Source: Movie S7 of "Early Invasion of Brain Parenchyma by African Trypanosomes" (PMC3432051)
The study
The authors infect mice with fluorescent bloodstream-form trypanosomes and use confocal microscopy through a cranial window to film small vessels of the cerebral cortex in living, anaesthetised mice, at several times after infection.

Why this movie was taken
It belongs to the recordings of cortical microvessels in female C57Bl/6 mice given Trypanosoma brucei brucei 90-13 expressing mOrange (Tbb-O). The matching figure and text indicate 10^5 parasites, injected intraperitoneally, two days before imaging; the movie caption itself does not repeat dose or time. Red: parasites. Green (false colour): vessel lumen, filled with Alexa 647-conjugated albumin; blood cells exclude this dye and look dark. Blue: nuclei, stained with Hoechst. Single panel, 50 frames; printed clock 0.00 to 79.87 s, about 1.6 s per frame. Scale bar 20 µm, from the matching figure.

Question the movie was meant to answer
What do blood flow, host cells and parasites do in these cortical microvessels during the recording?

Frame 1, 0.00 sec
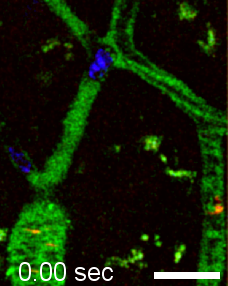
These are small vessels of the mouse cortex, where capillaries only about as wide as a blood cell link up with a larger microvessel. Endothelium with tight junctions, backed by pericytes and astrocyte endfeet, normally keeps albumin and cells in the lumen while red cells deform to pass through. The recording asks how blood, host cells and trypanosomes share this space about two days after infection, when parasites could be carried by flow, stop at the wall or cross it.

Labelled albumin is largely confined to the lumens, so there is no gross leak. In the diagonal capillary, a dark axial column between two plasma layers suggests red cells passing in file, drawn together by the scan. The wide vessel and the right-hand capillary carry dark transverse streaks, as expected of moving blood cells. The connecting capillary, between the upper junction and the wide vessel, is evenly dye-filled, so it holds plasma with few or no cells. A nucleus fills the dark gap at its upper end, and a second, slender nucleus lies between two thin dye lines in a short side branch at its lower end. Nuclei in the path of the plasma favour lodged leukocytes over endothelial cells or pericytes, which lie outside it, but no cell-type marker confirms this.

Trypanosomes in the wide vessel register as thin dashes, probably swept past quickly, whereas one in the right-hand capillary has a fuller shape and is probably slower or held at the wall. Extravascular specks bright in both channels are more likely autofluorescent or dye-laden cells than parasites.

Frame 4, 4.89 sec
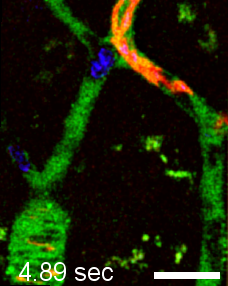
Several trypanosomes have come through the feeding branch and junction and along most of the diagonal capillary, with Hoechst-stained DNA spots inside them. Their overlapping traces run for nearly 40 µm, whereas one bloodstream form is about 20 µm long (PMC4752354), so there are several cells, cells drawn out as they travel with the scan, or both. One parasite tip reached the upper branch at 3.26 s, but it need not belong to this group: blood in cortical capillaries of awake mice averages about 0.7 mm/s (PMC6636997), fast enough to empty this whole route between frames. The stretched bodies therefore show neither slowing of the blood nor binding to endothelium. Plasma had already replaced much of the dark red-cell column by 3.26 s, so red cells seem to arrive unevenly.

Another parasite trace lies at the bend, where lumen continues out of view, so that outlet probably carries parasites too. The right-hand capillary holds coarser dark shapes than before, as slower blood cells would give, while the wide vessel still shows streaks.

The evenly dye-filled connecting capillary admits no visible parasites, and the nucleus at its upper end stays put. The parasite I thought might be wall-held in the right-hand capillary was gone by 1.63 s, so it was passing or only briefly delayed.

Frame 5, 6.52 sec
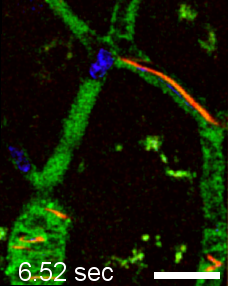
The trypanosomes that filled the diagonal capillary have cleared within 1.6 s, so they were passing through and not lodged or stably bound to endothelium. If the trailing cells went downstream, they covered about 50 µm, or at least 30 µm/s. T. brucei swimming among dense red cells has been measured at about 24 µm/s on average (PMC4752354), so plasma flow probably carried most of them.

What remains is one thin, smooth parasite trace following the capillary's curve for about 34 µm, longer than a typical single bloodstream form. A Hoechst line runs beside it, drawn out and offset rather than sitting as a compact spot, so this is probably one cell stretched by motion during the scan, though two in tandem are possible.

Dark blood-cell shapes again occupy the upper branch. A bent parasite lies far down the right-hand capillary, possibly one of the group. The wide vessel still carries parasites, while the connecting capillary remains plasma-filled beside its stationary nucleus.

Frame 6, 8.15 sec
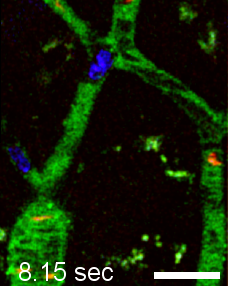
The diagonal capillary has returned to red-cell traffic: the long trypanosome has left, and a dark axial core between two plasma layers, as at the start, again suggests blood cells in file. This supports transit rather than stable adhesion.

A compact, curled parasite now lies at the head of the right-hand capillary, with a dark gap across the lumen just upstream that is probably a blood cell following it. If this is the same trypanosome, it moved roughly 25 µm and its long trace was indeed motion-stretched; a newcomer is equally possible. The bent parasite farther down has gone, so it was not held there either.

More parasites reach the upper branch and, as a small trace, the upper-left capillary. The connecting capillary still holds only plasma below its fixed nucleus, so cells are probably excluded by a narrowing or block there, though weak inflow could do the same. The wide vessel keeps streaming.

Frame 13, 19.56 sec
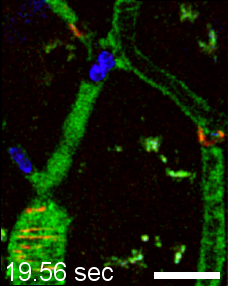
The upper-left capillary now looks like a near-stagnant plasma pocket with a trypanosome in it. A parasite stays there for most of the interval, changing shape and creeping about 10 µm toward the junction, with a slight backward shift on the way. That is far too slow for through-flow, so it is probably one cell wriggling under its own flagellum. It does not pass the fixed nucleus, where this dye-filled lumen tapers. The connecting capillary, on the nucleus's other side, still holds no visible cells. Together these strengthen a local block; a lodged leukocyte is plausible, but the nucleus does not identify the cell.

The diagonal capillary keeps flowing: at 16.30 s parasites line the upper branch and one side of this segment, stretched by motion, and by 17.93 s they are gone, leaving blood cells and plasma. At 19.56 s a curled parasite, or two, spans the bend, with a Hoechst streak inside. Arrest there cannot yet be judged.

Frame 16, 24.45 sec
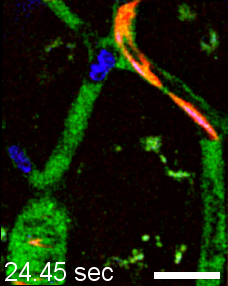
The through-route stays open and carries trypanosomes intermittently. The curled parasite at the bend has left by 21.19 s, so it was not arrested there; the one at the lower end of the right-hand capillary at 22.82 s may be the same cell. Blood cells and plasma then fill the path until 24.45 s, when several overlapping parasites occupy the upper branch and diagonal segment, like the earlier groups. Their drawn-out Hoechst streaks suggest cells moving with the scan, so the trace is probably longer than the cells themselves. Parasites seen together may have bunched at an upstream branch or behind slower blood cells, or clumped, but chance spacing in parasite-rich blood could also bring a few in at once.

In the plasma-filled upper-left capillary, the lingering trypanosome probes closer to the junction at 21.19 s, retreats roughly 7 µm by 22.82 s, then leaves view. Reversed swimming or a small backward shift of plasma could explain this; either fits little net flow beside the fixed nucleus. The connecting capillary still admits no visible cells, while the wide vessel shows fewer parasites.

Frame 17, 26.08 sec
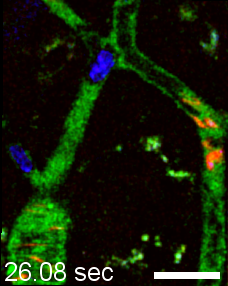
The trypanosome train has moved on and red-cell traffic has closed in behind it. The upper branch and upper diagonal capillary again show a dark axial core between thin plasma layers, while several parasites now sit at the lower bend and the head of the right-hand capillary. If these are the train's trailing cells, they covered up to about 40 µm in 1.6 s, roughly 23 µm/s. T. brucei can swim that fast in dense blood (PMC4752354), so the distance alone does not prove carriage, though blood cells moved through the same segment. They look shorter, with more compact Hoechst spots, so they have probably slowed or turned at the bend; a single frame cannot show arrest.

The parasites lie in a dye-rich stretch, with blood-cell shadows both upstream and downstream. They may therefore travel in a plasma gap between red-cell trains, and their separate bodies argue against clumping.

The wide vessel carries several parasite dashes again, so the earlier dip was just fluctuation. The nucleus at the junction and the plasma-filled connecting capillary are unchanged.

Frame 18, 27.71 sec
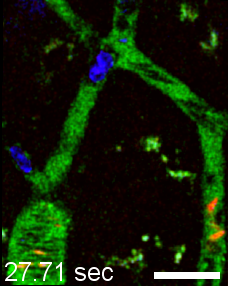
The trypanosome group has been carried on around the bend, so the apparent slowing there was not arrest. The bend and the head of the right-hand capillary are clear, and at least two compact parasites now lie farther down that capillary. If these belong to the same group, they moved roughly 15-30 µm in 1.6 s, a speed that swimming, drift with the plasma or both could give. They are still close together, with blood-cell shadows nearby.

Behind them, the red-cell file has loosened: the diagonal capillary's continuous dark core is now separate dark shapes divided by plasma, and dye fills the junction. Capillary haematocrit therefore fluctuates within seconds. A small Hoechst spot in the junction lumen lacks mOrange; it may be a moving parasite's DNA caught out of register.

The nucleus beside the junction holds its place and its waisted, two-part outline. A segmented or indented leukocyte nucleus would look like this, but outline alone cannot identify the cell. The connecting capillary still shows no cells.

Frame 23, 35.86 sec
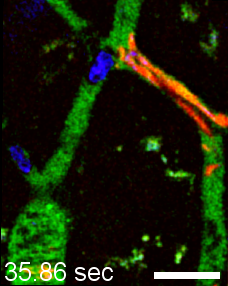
The feeding branch has delivered another trypanosome train. The diagonal capillary held only blood cells and plasma until 34.23 s, apart from small Hoechst traces, with a faint parasite trace upstream; by 35.86 s overlapping parasites occupy about 40 µm of it. Cell-free plasma follows them, again compatible with travel in a plasma gap. Hoechst signal lies within the bodies, but a single frame cannot show arrest.

One strand swings out of view at the bend while another points into the right-hand capillary, so flow probably divides here. That would help explain the slower parasites downstream: the earlier group advanced only about 7-8 µm by 29.34 s, roughly 5 µm/s, within swimming range, and was gone by 32.60 s. A different parasite crossed the head of that capillary at 32.60 s as a thin dash.

The junction nucleus keeps the same position and waisted outline. The connecting capillary still admits no visible cells. Blood-cell shadows in the wide vessel are coarser now, perhaps from briefly slower flow.

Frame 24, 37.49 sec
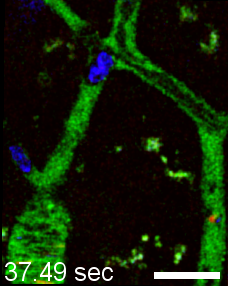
The trypanosome train has cleared the diagonal capillary within 1.6 s, so it too was in transit. Red cells have followed the plasma gap behind it: a dark axial core between two plasma layers now runs from the upper branch to the bend.

The division of flow at the bend is better supported, because dye-filled lumen continues out of view there while the right-hand capillary receives mostly plasma. Red cells probably favour the faster outlet, leaving the slower one cell-poor, as plasma skimming does in other microvascular beds. One compact parasite remains there, its Hoechst spot beside the mOrange signal. If it is the one seen just past the bend, it moved about 15 µm, near 9 µm/s; the blood-cell shadows below it seem to have shifted similarly, favouring drift with plasma over swimming alone.

The wide vessel's streaks are fine again, so any slowing was brief. The junction nucleus has not moved or changed its outline, and the connecting capillary beside it still shows no cells.

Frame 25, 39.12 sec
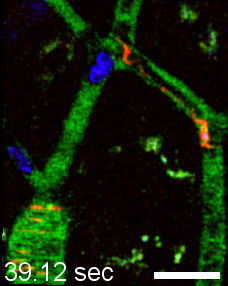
A new group of trypanosomes has entered the diagonal capillary within one 1.6 s interval, only two frames after the last. One curls at the upper junction, a thin strand hugs the inner wall, and a fuller body sits at the inner corner of the bend with a compact Hoechst spot. Its compact DNA suggests that this cell is slower than the strand, which may be motion-stretched. Slowing where flow divides is plausible, but one frame cannot show arrest.

A dark band, probably blood cells, runs beside the strand, with plasma along the outer wall. Parasites can therefore share the lumen with red cells, perhaps displaced toward the wall, so my plasma-gap explanation cannot cover every group.

The compact parasite in the right-hand capillary has gone; if it left downstream, it averaged at least about 12 µm/s, which drift with plasma or active swimming could each give. The wide vessel carries more parasite dashes, while the connecting capillary still admits no visible cells.

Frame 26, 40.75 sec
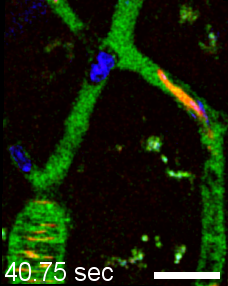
The capillary route remains open, and the feeding branch now delivers a long stretch of cell-free plasma with trypanosomes at its leading part. Dye evenly fills the upper branch and junction, replacing the dark blood-cell band, so local haematocrit has again dropped within 1.6 s. This brings back the plasma-gap pattern, though the previous group shows that it is not the only way parasites travel.

The curled parasite has left the junction, and the one at the bend has gone too, so neither was arrested. The thick, straight mOrange body midway along the diagonal capillary holds Hoechst spots about 14 µm apart, too far for one unstretched cell's nucleus and kinetoplast. It is probably two or more overlapping trypanosomes. Hoechst streaks beside it, without mOrange, are probably parasite DNA displaced by motion between channels.

A small parasite trace reappears at the far end of the upper-left capillary. The connecting capillary still shows only plasma beside its fixed nucleus.

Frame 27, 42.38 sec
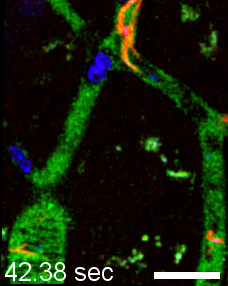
The two-outlet route has cleared one trypanosome group and received another within 1.6 s, so the thick cluster in the diagonal capillary was also in transit. A parasite now lies at the edge of view where lumen continues beyond the bend, and another, compact and bent, lies far down the right-hand capillary. If both came from that cluster, parasites use both outlets, strengthening the case for divided flow. The bent one would have covered at least roughly 30 µm, about 18 µm/s, which drift or vigorous swimming could each give.

The plasma stretch has passed, and dark blood-cell shapes again occupy the diagonal capillary. At least two elongated parasites follow immediately behind them, separating and overlapping along the upper branch. This order fits bunching behind slower blood cells, though one frame cannot show it.

The wide vessel carries fewer parasites, including a V-shaped trace that may be one slower cell or two crossing. The upper-left trace has gone, and the connecting capillary remains without visible cells.

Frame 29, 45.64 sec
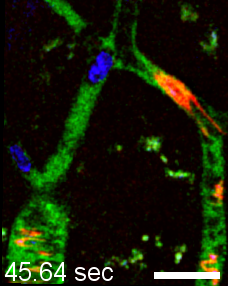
The divided route has passed one trypanosome group and taken in another, while the right-hand capillary lets parasites linger. By 44.01 s the pair in the upper branch had gone and red cells had followed, seen as a dark axial core aimed mainly at the out-of-view outlet. At 45.64 s a cluster of overlapping parasites fills the diagonal lumen. One leading strand points toward each outlet, which further supports divided flow. Blood-cell shadow lies behind the cluster, so bunching behind red cells cannot explain every group.

Far down the right-hand capillary, a bent parasite, probably the same cell, advances only about 3-4 µm per frame, or 2-3 µm/s. Swimming, slow plasma drift or brief wall contact could each give this speed. The 18 µm/s I inferred from its supposed origin is therefore either not sustained or a false match. Another parasite now sits upstream of it.

The wide vessel shows thicker parasite traces and coarser blood-cell shadows, suggesting a momentary slowdown. The junction nucleus and cell-free connecting capillary are unchanged.

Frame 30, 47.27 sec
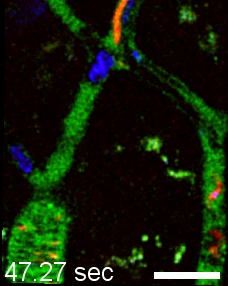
The through-route keeps carrying trypanosomes while the right-hand capillary remains a slow side path. The cluster has left the diagonal capillary, replaced by a broad blood-cell shadow along its inner side, so that group was in transit too. A long, smooth parasite trace fills part of the upper branch. Its parallel but offset Hoechst streak suggests motion between channels, and the smaller Hoechst spot just past the junction may likewise be displaced parasite DNA.

The right-hand capillary now holds more plasma and fewer blood-cell shadows, consistent with plasma skimming. Two parasites lie there. If they are the same pair, the upper one reshaped nearly in place while the lower one moved about 6-7 µm upstream; such unequal movement would favour active swimming in weak flow. Alternatively, the upper cell drifted about 16 µm downstream and a cluster member replaced it, so neither arrest nor upstream swimming is established.

Thin dashes in the wide vessel suggest its slowdown was brief. The connecting capillary is unchanged.

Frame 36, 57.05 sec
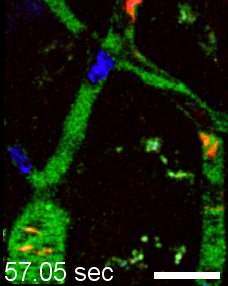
The right-hand capillary now speeds up and slows down, so my "slow side path" label was too fixed. By 48.90 s both lingering trypanosomes had gone, leaving one thin transverse dash, and at 52.16 s fine blood-cell streaks accompany another dash, as in the fast wide vessel. Those parasites were therefore delayed at most, not stably bound. Changing red-cell load at the bend could shift resistance between the two outlets.

The feeding branch still delivers trypanosomes at irregular intervals. At 50.53 s they extend from the junction, where Hoechst-stained DNA is prominent, along the diagonal capillary into the right-hand one, yet all but a dash have cleared by 52.16 s. Red cells then file through with no parasites in the diagonal segment until 57.05 s, although a compact parasite lies far down the right-hand capillary at 55.42 s. At 57.05 s mOrange returns upstream and faintly along the diagonal's outer wall. A bent parasite, or two, at the head of the right-hand capillary cannot yet be called arrested.

The junction nucleus and cell-free connecting capillary are unchanged.

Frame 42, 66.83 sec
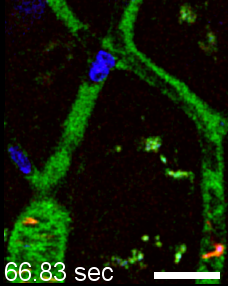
The bent trypanosome at the head of the right-hand capillary was gone by 58.68 s, so it was not arrested there, and the outflow then shifted again. Two more parasite traces came through at 60.31 s, one in the upper branch and one along the diagonal's outer wall, and had cleared by 61.94 s while fine blood-cell streaks filled the right-hand capillary. From 63.57 s these gave way to coarse dark shapes and compact parasites, which fits slower flow. A parasite strand meanwhile pointed into the out-of-view outlet, so both outlets probably carry trypanosomes. If one compact parasite is followed down the right-hand capillary, it moved about 7 µm, then 22 µm, in successive 1.6 s steps. Uneven drift with red-cell traffic or bouts of swimming could explain this, and its identity is uncertain.

At 63.57 s several Hoechst spots, spanning about 8 µm without mOrange, lay beside a large blood-cell shadow below the junction. They could be a passing leukocyte's segmented nucleus or displaced parasite DNA. They had left that site by 65.20 s, when smaller spots appeared at the bend.

The diagonal capillary now carries blood cells and plasma without visible parasites. The junction nucleus and cell-free connecting capillary remain unchanged.

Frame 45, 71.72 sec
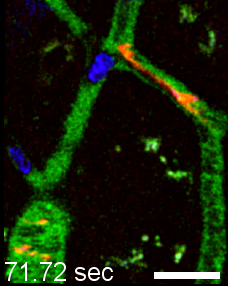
The feeding branch has delivered another trypanosome train, ending the parasite-free spell in the diagonal capillary. At 70.09 s neither segment held visible mOrange, yet by 71.72 s overlapping parasites reach from the junction almost to the bend. A front entering from out of view must have advanced about 45 µm or more in 1.6 s, at least 27 µm/s. That is at or above the average for T. brucei swimming in dense red cells (24 µm/s, PMC4752354), so blood flow probably carried it. Two thick bodies joined by a thin strand, with Hoechst spots in the downstream one, suggest several cells, some stretched by motion. Dye-rich plasma lies along their outer side.

Before they came, red-cell traffic rearranged. One dark core at 68.46 s became two dark lanes around a plasma stripe at 70.09 s, probably red cells travelling staggered, as in capillaries slightly wider than the cells.

The bent parasite in the right-hand capillary had gone by 68.46 s. A transverse dash at 70.09 s and fine streaks now suggest that flow there has quickened again. The wide vessel still carries parasites; the junction nucleus and connecting capillary are unchanged.

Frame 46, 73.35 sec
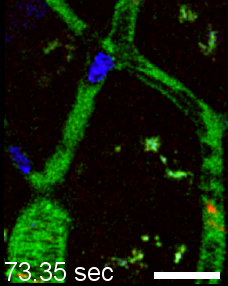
The trypanosome train has cleared the diagonal capillary within 1.6 s, so this group was also in transit and not bound to endothelium. Only a compact parasite and a thin strand remain in view, about midway down the right-hand capillary. If they came from the train's downstream cluster, they covered roughly 30-35 µm, near 20 µm/s. T. brucei can approach that by swimming in dense blood (PMC4752354), so flow is likely but not proved by this step. The other cells have left, by which outlet is unseen.

Red cells have closed in behind: the upper branch has a dark core, and the diagonal capillary carries a dark lane along its inner side beside a thick outer plasma layer. That asymmetry continues into a plasma-rich stretch past the bend, as uneven splitting of cells and plasma would produce. Blood-cell shadows in the right-hand capillary are coarser again, so the quickening I inferred there was brief at most.

The wide vessel streams with fine streaks and a few parasite dashes. The junction nucleus and cell-free connecting capillary are unchanged.

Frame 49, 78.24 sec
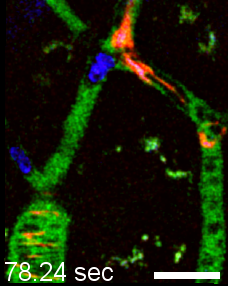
The feeding branch has delivered one of the densest trypanosome groups so far. At 74.98 s, plasma with no visible parasites filled the junction and upper diagonal capillary, so a plasma gap alone does not bring a train. Red cells followed, seen as a dark core at 76.61 s beside one small mOrange trace past the junction. By 78.24 s, overlapping parasites with Hoechst-stained DNA crowd the upper branch and diagonal segment, a strand running ahead between thin plasma layers. Bunching behind red cells could give this order, but so could chance arrival, since other groups came with plasma.

At the bend, mOrange curves around a dark shape about 5 µm wide, probably a parasite, or two, bent round a red cell where flow divides. Arrest there cannot be judged.

In the right-hand capillary, two parasite traces stayed near their earlier positions at 74.98 s, one now forked, but were gone by 76.61 s. If they were the same cells, they paused briefly and then left, again uneven flow and not stable adhesion.

The wide vessel carries more parasite dashes, and a faint one lies in the dim neck toward the connecting capillary, as far up as parasites reach. That capillary stays plasma-filled and free of visible parasites, and the junction nucleus is unchanged.

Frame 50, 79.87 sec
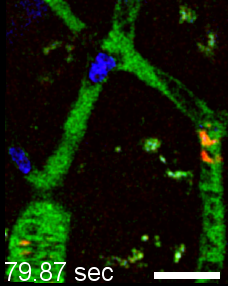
The dense trypanosome group has cleared the upper branch and diagonal capillary within 1.6 s, so it too was in transit. Behind it, about 20 µm of cell-free plasma fills the junction and upper diagonal segment, with red-cell shadows both ahead and upstream. Red cells therefore still arrive in separate runs.

Two compact parasites lie about 5 µm apart along the inner side at the head of the right-hand capillary, with small Hoechst spots just upstream, probably displaced parasite DNA. One occupies almost the same site as the curved parasite before. It may have lingered where flow divides, or trailing cells may have replaced it after travelling about 35-40 µm. The recording ends here, so arrest cannot be judged.

The wide vessel carries fewer parasites, and the junction nucleus and cell-free connecting capillary are unchanged. Over 80 s, I saw no convincing stable adhesion, wall crossing or gross albumin leak in this plane; such a short recording cannot exclude rarer or slower events.

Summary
Cortical capillaries carry red cells in file, with plasma along the wall; trypanosomes share this lumen, moved mainly by flow. From 0 to 79.87 s, parasites appeared in the feeding branch or diagonal capillary in 20 of 50 frames (including 4.89, 24.45, 35.86, 45.64, 71.72 and 78.24 s) and usually cleared within about 1.6 s. Several traces ran 30-40 µm, longer than one parasite, so moving cells were probably stretched by the scan and true speed in this route is uncertain. The 71.72 s front advanced at least 27 µm/s. At the bend, flow probably divided: parasite strands pointed toward both outlets at 35.86 and 45.64 s, and the right-hand capillary repeatedly slowed and quickened.

The wide vessel streamed throughout. The connecting capillary stayed filled with plasma, without visible blood cells or parasites. A fixed nucleus, about 10 by 6 µm, filled the lumen at its upper end; a second, slender one stayed inside a side branch at its lower end, with plasma along both sides. Beyond the upper nucleus, one trypanosome lingered in the plasma-filled upper-left capillary for much of about 8-23 s, changing shape and shifting back and forth. Dye stayed largely within the lumens.

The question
The movie answers partly. Blood flow persisted, but unevenly: the wide vessel and diagonal route carried cells, the right-hand capillary fluctuated, and the connecting and upper-left capillaries looked nearly stagnant. Parasites mostly passed through (24.45 to 27.71 s; 71.72 to 73.35 s); some paused, but none showed convincing stable adhesion or wall crossing. The pair at 79.87 s cannot be judged. Among host cells, red cells moved in runs, while two nucleated cells stayed put throughout. Their place within the lumen makes lodged leukocytes the likeliest reading, though Hoechst alone cannot exclude endothelium or a pericyte. By their captions, the study's other recordings at this dose show arrested leukocytes rare at 24 h and more numerous at 48 h. Without an uninfected control here, no effect can be attributed to infection.

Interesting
1. Two nucleated cells flank a plasma-filled capillary, one at the junction and one in a side branch. Lodged leukocytes could be plugging a small part of the network while neighbouring flow continues, though pericyte constriction or balanced pressures could also stop flow. I am confident of the cell exclusion and fairly confident of a plug. Leukocyte, endothelial and pericyte markers, z-stacks and dye photobleaching would test this, and uninfected mice would show whether infection matters.

2. A trypanosome in still plasma behaves differently from those in the stream: it wriggles and reverses beside the junction nucleus, creeping only about 10 µm in 11 s. Plugged segments might therefore give parasites longer contact with endothelium; that is a guess. Following many plugged and open capillaries for longer, with wall markers, would test it.

3. Parasites in the through-route seem to come in groups, but their timing across frames is no more clustered than chance, and stretching exaggerates group size. Bunching in plasma gaps or behind red cells fits some groups and not others, so I give it low confidence. Faster imaging of upstream branches, with co-injected inert particles, would separate real grouping from chance.

4. Parasites intermittently slow at the bend and in the right-hand capillary, where several steps (about 5-20 µm/s) lie within reported T. brucei swimming speeds (PMC4752354). Shifting red-cell load may divert flow and give swimming more influence. I am moderately confident of variable flow. High-speed tracking of red cells, live parasites and immobilised parasites in both outlets would test it.

